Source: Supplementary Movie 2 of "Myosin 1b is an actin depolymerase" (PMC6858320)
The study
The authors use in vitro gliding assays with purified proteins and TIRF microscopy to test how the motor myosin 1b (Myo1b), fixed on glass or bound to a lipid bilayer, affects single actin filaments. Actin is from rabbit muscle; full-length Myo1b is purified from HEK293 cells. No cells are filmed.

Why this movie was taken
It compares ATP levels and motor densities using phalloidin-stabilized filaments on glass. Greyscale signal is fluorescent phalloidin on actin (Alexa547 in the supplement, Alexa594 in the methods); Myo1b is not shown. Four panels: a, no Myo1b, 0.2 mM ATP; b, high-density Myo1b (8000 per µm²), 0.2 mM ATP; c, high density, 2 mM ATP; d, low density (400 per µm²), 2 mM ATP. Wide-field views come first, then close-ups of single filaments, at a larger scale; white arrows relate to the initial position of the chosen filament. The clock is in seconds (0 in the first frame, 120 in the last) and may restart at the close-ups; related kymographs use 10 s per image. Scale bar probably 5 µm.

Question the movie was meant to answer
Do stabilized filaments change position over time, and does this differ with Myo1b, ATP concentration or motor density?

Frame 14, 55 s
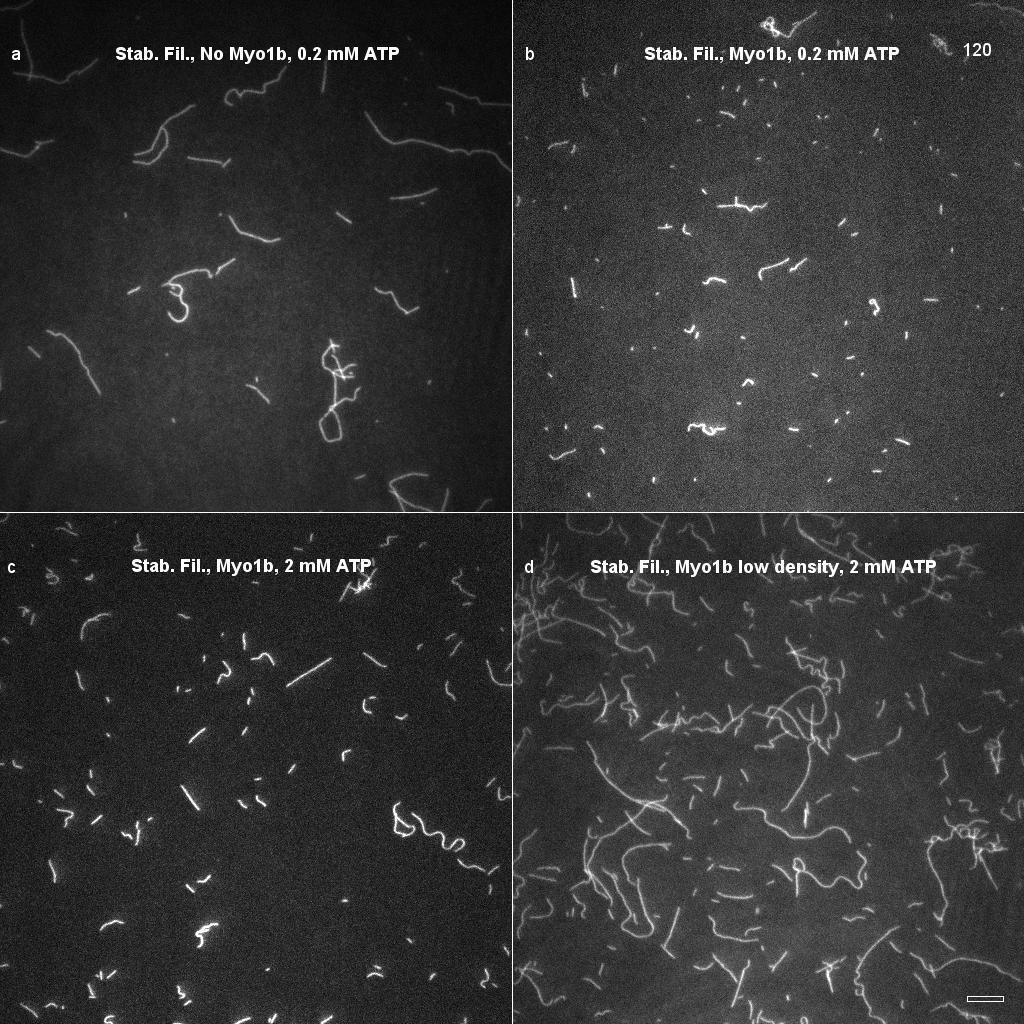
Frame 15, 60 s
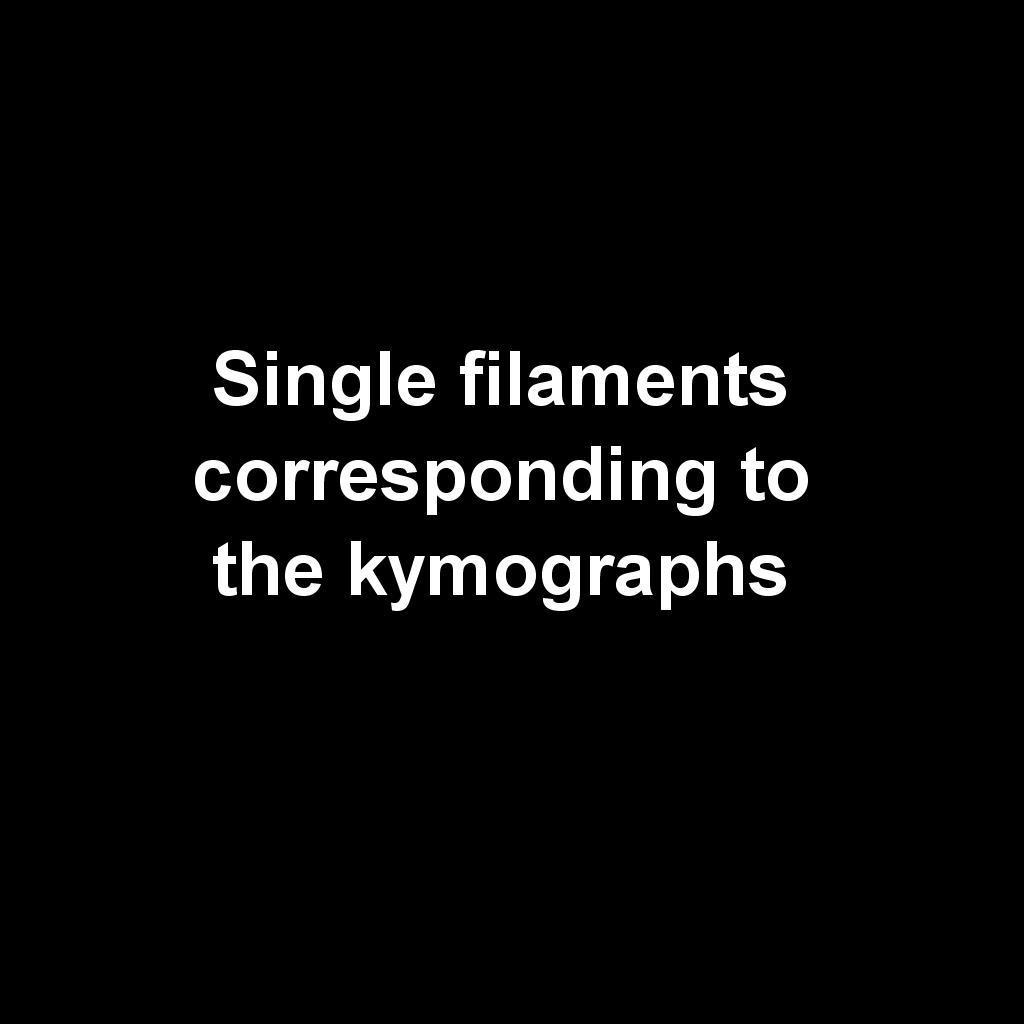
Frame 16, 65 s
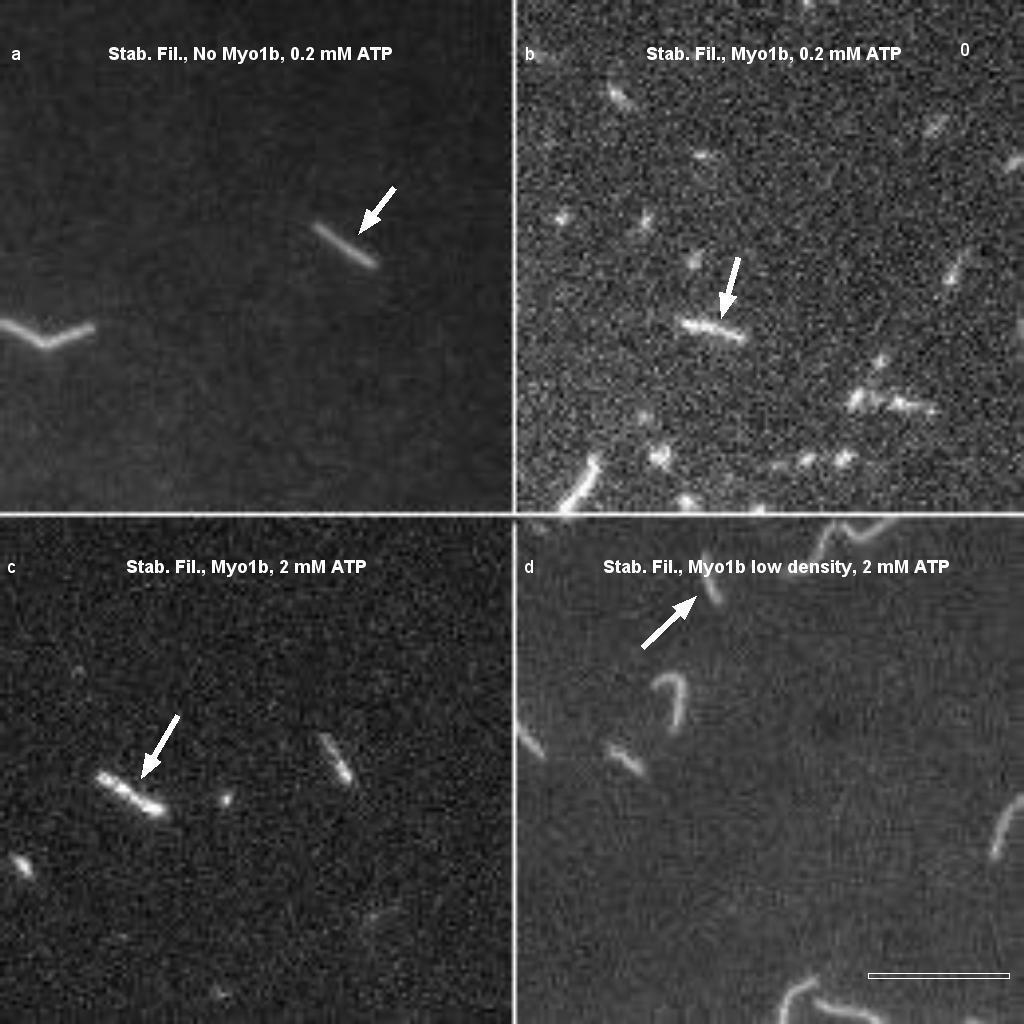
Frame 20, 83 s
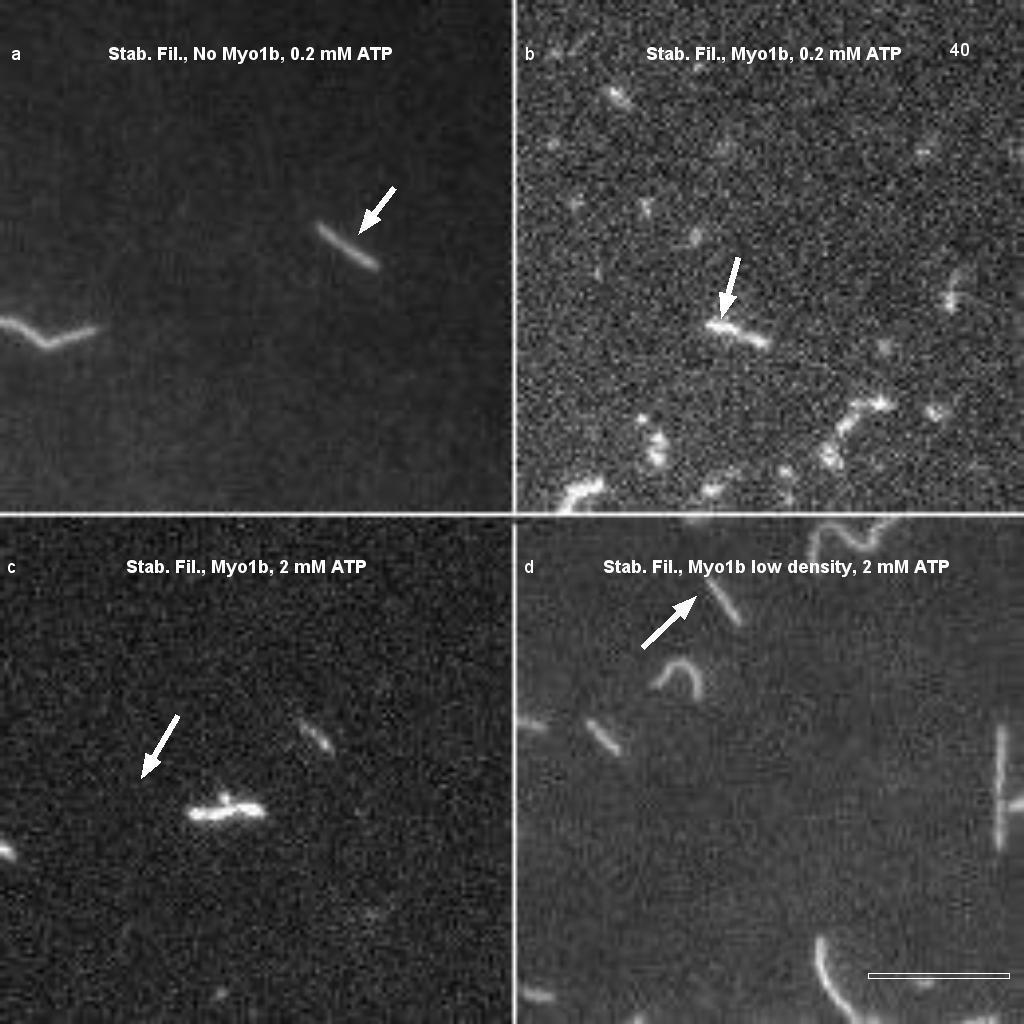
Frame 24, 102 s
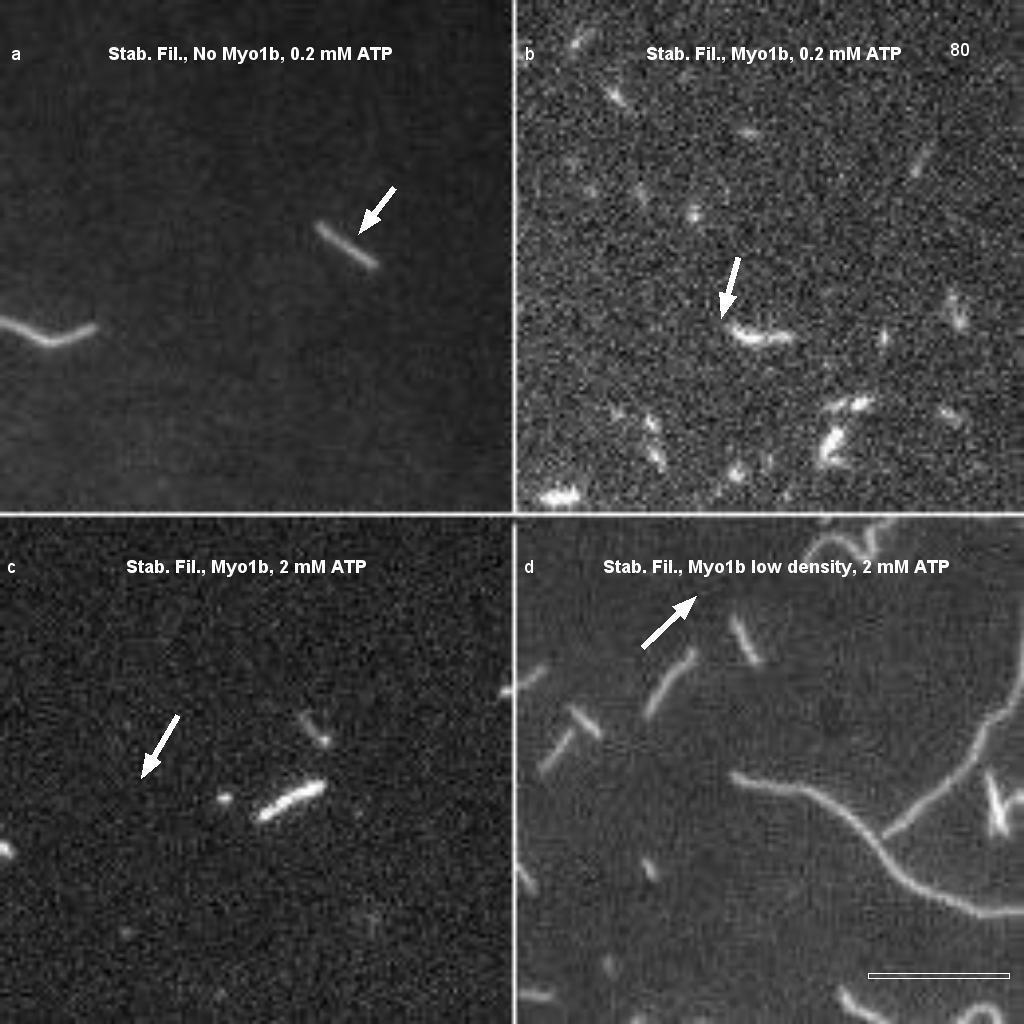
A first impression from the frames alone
The fastest filament pauses as its middle crosses a stuck spot, turns there, then recovers its speed. Seen: the filament advances roughly 0.6 to 1 µm per 10 s interval (bar taken as 5 µm), but between clock 40 and 50 s it moves only about 0.1 to 0.3 µm, when its midpoint lies beside the stationary spot. It kinks near the spot at clock 70 s, then leaves on a new, upward-turned course at its earlier speed. The notes averaged over 40 s and saw only a slower stretch. Inference: the spot, probably a short actin piece held by motors or stuck to glass, acts as a local brake or deflector through shared heads, crowding or contact. The stall would then be local resistance and not a change in motor chemistry. A cluster of inactive heads at that site, or chance, could look the same.

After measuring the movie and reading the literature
A gliding filament pauses, but not specially at spots
An actin filament pushed by myosin 1b does stop for about ten seconds beside a stuck speck, but in the same movie 9 of 13 fast-moving filaments also stop at least once, mostly with nothing visible near them, so the speck need not be the cause.

The first reader saw a filament on dense myosin 1b stall as its middle passed a small fixed speck of actin, turn, and regain its speed, and suggested that the speck acted as a brake or deflector. The cause cannot be tested directly: myosin is not imaged, this is one encounter, and the close-up could not be located in the wide view to check its timing.

The stall is real. The filament advances about 0.6-0.95 µm every 10 s, but only 0.13 µm between 40 and 50 s, and its leading tip moves 0.11 µm. Background noise differs between the two frames, so it is not a repeated image. The midpoint is abreast of the speck. The turn is less tidy: the heading swings from -23° to +10° before the stall, and the conspicuous kink comes 20 s after it.

The link to the speck is not supported. During the stall the filament's axis runs about 0.5 µm from the speck's centre. It lies over the speck at 60 s and then leaves at full speed. Of four steps between 30 and 70 s, one is a stall.

The reader's own test was whether pauses occur elsewhere. They do. In the wide view of the same condition, 9 of 13 fast-moving filaments pause at least once, in 12 of 127 steps. Within 0.45 µm of another object or static spot the count is 1 of 8 steps, away from them 11 of 119; at 0.8 µm it is 1 of 17 against 11 of 110 (Fisher p 0.56 and 1.0). A speck as bright as this one would have been detected. One 3.3 µm filament in empty surroundings is a close twin: about 0.7-0.8 µm per step, one step of 0.14-0.27 µm by its tips, then full speed and a bend. One pause in 12 intervals is what the rate predicts. Against this reading, near-object steps are few, a modest effect would be missed, automated steps are imprecise, and only two wide-field pauses were verified by tips. Movies 1 and 8 gave too few fast movers to decide.

The best reading is ordinary intermittent gliding beside a speck; whether non-cycling heads, an uneven motor patch or random coupling causes it is untested. The paper plots this filament in Fig. 2a, where rows five and six barely shift beside the dotted line of the speck, without comment, and selects filaments that move throughout. Pauses from strongly binding heads and stop times as a routine measure are known. The finding is ordinary.

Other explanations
1. Spot acts as a local brake or deflector (first reader). About 15%. For: the stall falls when the midpoint is abreast of the spot; the raw near rate at 0.45 µm, 1/8 (1/5 with all movers), is nominally higher than 11/119. Against: that difference is not significant and vanishes at 0.8 and 1.2 µm; axes about 0.5 µm apart during the stall; full speed resumes after the filament lies over the spot; turning starts before. Not excluded.

2. A cluster of inactive heads at that place, which also holds the spot. About 8%. For: the authors remove an inactive Myo1b fraction by spin-down. Untested: no myosin image. Overlaps with the best explanation.

3. Acquisition or display artefact. About 2%. Against: noise is independent between frames 20 and 21, the tail swings during the step, and wide-field pauses fall at different times in different filaments. One irregular interval in the close-up is not strictly excluded.

4. Tracking noise for the close-up stall. Under 1%: head tip and centroid agree and all other head steps are at least 0.68 µm.

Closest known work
Nearest: PMC5524339 (opened). Actin on skeletal HMM with traces of non-motile G680V myosin alternates pauses with steady movement. Same: stop and resume. Differs: myosin II, engineered head, 0.1 s sampling.

PMC3812040 (opened in part): stop times, run times and motile fraction are frame-to-frame measures of gliding on smooth muscle myosin. Differs: myosin II, no obstacles.

PMC7522023 (opened in part; same group, Myo1b): branches slow gliding from 50.3 to 33.1 nm/s by friction. Differs: permanent branch, not a passed spot.

PMC6494787 (opened, searched for pausing without match; abstract): dead heads may compromise motility. PMC6445948, PMC10646037, PMC3424228: abstracts only.

Left as new: at most that such pauses are visible on Myo1b, an unreported detail of a known behaviour.

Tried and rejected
Matching the close-up to the wide field as a timing control: no consistent position (a check was also off by one frame, since frame 1 is a title slide). Duplicate-frame test: negative. All-mover count (11 of 20 filaments, 16 of 185 steps) replaced by the fast-mover count, because pauses of filaments at 26-40 nm/s cannot be told from noise. Movies 1 and 8: no movers with the first thresholds, 5 each with relaxed ones, some at 11-18 nm/s per filament, so their flagged pauses are not relied on. Low-density panel d not tracked (crowded).

